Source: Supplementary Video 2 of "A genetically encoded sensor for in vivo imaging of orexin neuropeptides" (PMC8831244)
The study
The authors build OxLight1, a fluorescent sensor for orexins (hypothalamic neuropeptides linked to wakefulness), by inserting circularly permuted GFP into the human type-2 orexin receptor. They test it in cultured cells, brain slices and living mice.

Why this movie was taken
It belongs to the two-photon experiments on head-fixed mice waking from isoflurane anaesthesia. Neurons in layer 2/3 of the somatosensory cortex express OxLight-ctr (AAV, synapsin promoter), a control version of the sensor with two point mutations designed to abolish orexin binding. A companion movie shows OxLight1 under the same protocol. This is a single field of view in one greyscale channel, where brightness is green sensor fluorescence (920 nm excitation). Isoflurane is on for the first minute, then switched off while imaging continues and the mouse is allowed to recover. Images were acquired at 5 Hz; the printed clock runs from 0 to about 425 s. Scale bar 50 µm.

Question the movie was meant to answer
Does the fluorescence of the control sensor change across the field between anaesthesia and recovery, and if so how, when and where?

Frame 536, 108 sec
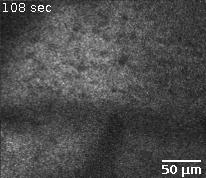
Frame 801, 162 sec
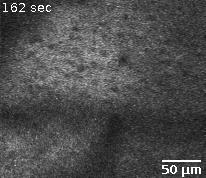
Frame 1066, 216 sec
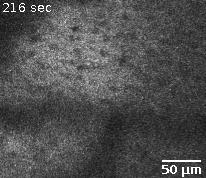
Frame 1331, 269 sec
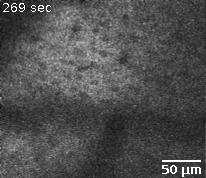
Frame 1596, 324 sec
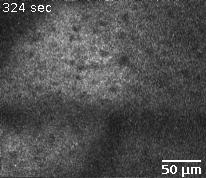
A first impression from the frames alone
The gain is graded across the tissue, from slight loss beside the vessel band to about 25% far from it. Regional values in the notes run from about -1 to -2% beside the band, through about 10% in the centre, to about 25% far away. In the frames the brightest neuropil moves away from the band between the early and late periods. A uniform pH change, peptide wave or detector gain should not give a sign change within about 100 µm. Inference: the brain may have tilted about an axis roughly parallel to the band, so one side moved into brighter tissue and the other into shade. Changed absorption by unevenly placed surface vessels is the main rival.

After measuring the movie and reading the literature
Control sensor brightens unevenly as mouse wakes
In this one recording, a control sensor that should not detect orexin still brightens by about 9% on average as the mouse wakes. The rise is near zero in one patch and over 25% in another about 80 µm away, and the look of the imaged cells changes too, so tissue movement and changing vessel shadows are likelier causes than orexin, though neither was measured directly.

In this movie neurons of somatosensory cortex carry OxLight-ctr, a sensor mutated so that it should not bind orexin, while the mouse wakes from isoflurane. The first reader saw the brightening graded from a slight loss beside a dark vessel band to about 25% far from it, and proposed that the brain tilted. No z-stack or second colour exists, so the cause cannot be tested directly.

The unevenness is real. Of 248 small tiles, 230 rise beyond twice the null spread, 15 do not change and 3 fall. The mean is about 9%, with SD 5.4% against 0.9% for a split of the anaesthetised period. Top-centre tissue gains 20% and the middle 12%, with or without black-level correction in the same order.

The geometry is not as described. Only 5 of 54 tiles in the strip beside the band are negative. Elsewhere beside the band, within it and beyond it, tissue gains 6-8%. The trend reverses on the right, and a plane predicts left-out blocks poorly (R2 0.13). A rigid tilt about the band should make its far side fall; it rises.

What else changed? Large regions stay aligned to within 0.2 px, but fine structure departs from the anaesthetised image. Of 56 dark cell-like blobs, 32 deepen and 9 pale, against 1 in a split-half control. In the hot patch neuropil gains more than somata, even with held-out masks, which simple overhead absorption would not produce; in other regions this comparison is mixed or reversed. The dark corner retreats by about 4 µm and partly returns, as expected if a dilated vessel narrows; isoflurane does dilate arterioles.

My reading, at about 60%, is slow, uneven movement of tissue through the focal plane mixed with changing vessel absorption. Several measurements do not help it. Local decorrelation does not predict local gain, a fast-jitter test was inconclusive, and the timing of structural change matches the vessel shadows as well as the hot patch. Vessel absorption alone therefore stays open at about 25%.

The OxLight1 movie is also uneven and changes structure as it brightens, but orexin sensing is mixed in there.

The paper plots the control's roughly 10% average rise, including one falling field, and regional control activity, but no control gain map, and the Methods passage read describes no axial or vascular correction. Uneven, ligand-independent green signals are already documented with GFP. The result is one field's example of a known confound, and a caution when reading sensor microdomains on waking. The simple tilt is not supported.

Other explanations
1. Rigid tilt about an axis parallel to the band (first reader), about 8% as the main cause. FOR: significant row slope. AGAINST: tissue beyond the band gains instead of falling, the trend reverses on the right, plane block-CV R2 0.13, and a left tile with about 1% gain is among the most decorrelated (0.88), so it is no still pivot. A small tilt within a non-planar movement is not excluded.
2. Vessel absorption alone, about 25%. FOR: corner-edge retreat, and corner timing matches the structure index at least as well as the hot patch does; isoflurane dilates mouse arterioles to about 164% of awake diameter; GFP alone shows occlusion signals. AGAINST: distance to the corner shadow has CV R2 near 0, the hottest patch is outside the corner, 9 of 56 blobs pale while 32 deepen, and soma and neuropil differ in the hot patch. Unseen vessels above the plane remain possible.
3. Uniform change (detector, laser, pH), under 5% for the gradient. It gives no pattern but could supply part of the shared ~9%. Extended Data Fig. 5b titrates orexin-bound OxLight1, so it does not test pH for the control.
4. Residual orexin binding or local peptide, about 2%. Orexin fibres are present in this layer (Extended Data Fig. 9b), but the control is flat to both orexins at 10 µM in HEK cells, with no visible response in the neuron images (Extended Data Fig. 3d-f).
5. Bleaching or noise: excluded as the cause; signal rises and null SD is 0.9%.

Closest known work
Nearest: PMC10853926 (opened). In somatosensory cortex, control GFP split into 256 subregions shows neighbouring increases, decreases and no change after whisker stimulation. Same: uneven, ligand-independent green signal in one two-photon field. Differs: stimulus-locked, no structural change reported in the passages read, no waking.
PMC12119086 (opened): GFP signals in awake mouse cortex follow vessel size (over 80% of variance in example sites); pixelwise maps are vessel-shaped or broad. Differs: awake events, recordings with visible z-motion discarded.
PMC11568297 (opened): isoflurane dilates adult arterioles to 164%, little venule change; no fluorescence map.
PMC7318612 (opened): z-motion alters fluorescence and is corrected with a reference volume; locomotion, synapse ROIs.
PMC8831244 (source, opened): average control gain only.
Left as new: a minutes-long, two-step uneven rise of a non-binding sensor during emergence from isoflurane, accompanied by changed cell structure, in one field.

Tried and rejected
Plane, signed and unsigned distance from the band, corner-shadow distance, baseline brightness, both vessels and quadratic fits: none exceeds block-CV R2 0.23 (signed distance to band); quadratic R2 0.45 falls to 0.05. Black-level artefact: rejected. Lateral drift: at most 0.2 px in large regions; local warping above 0.5 px in 1 of 54 patches. Fast-jitter test for z-motion: inconclusive. Decorrelation as a local depth map: no relation to gain. Stepwise timing to separate movement from vessels: does not discriminate. A first soma/neuropil test shared its images with the mask; repeated with held-out frames it holds in the hot patch only. Frame-edge tiles, the clock and the scale-bar area were left out of the fits.

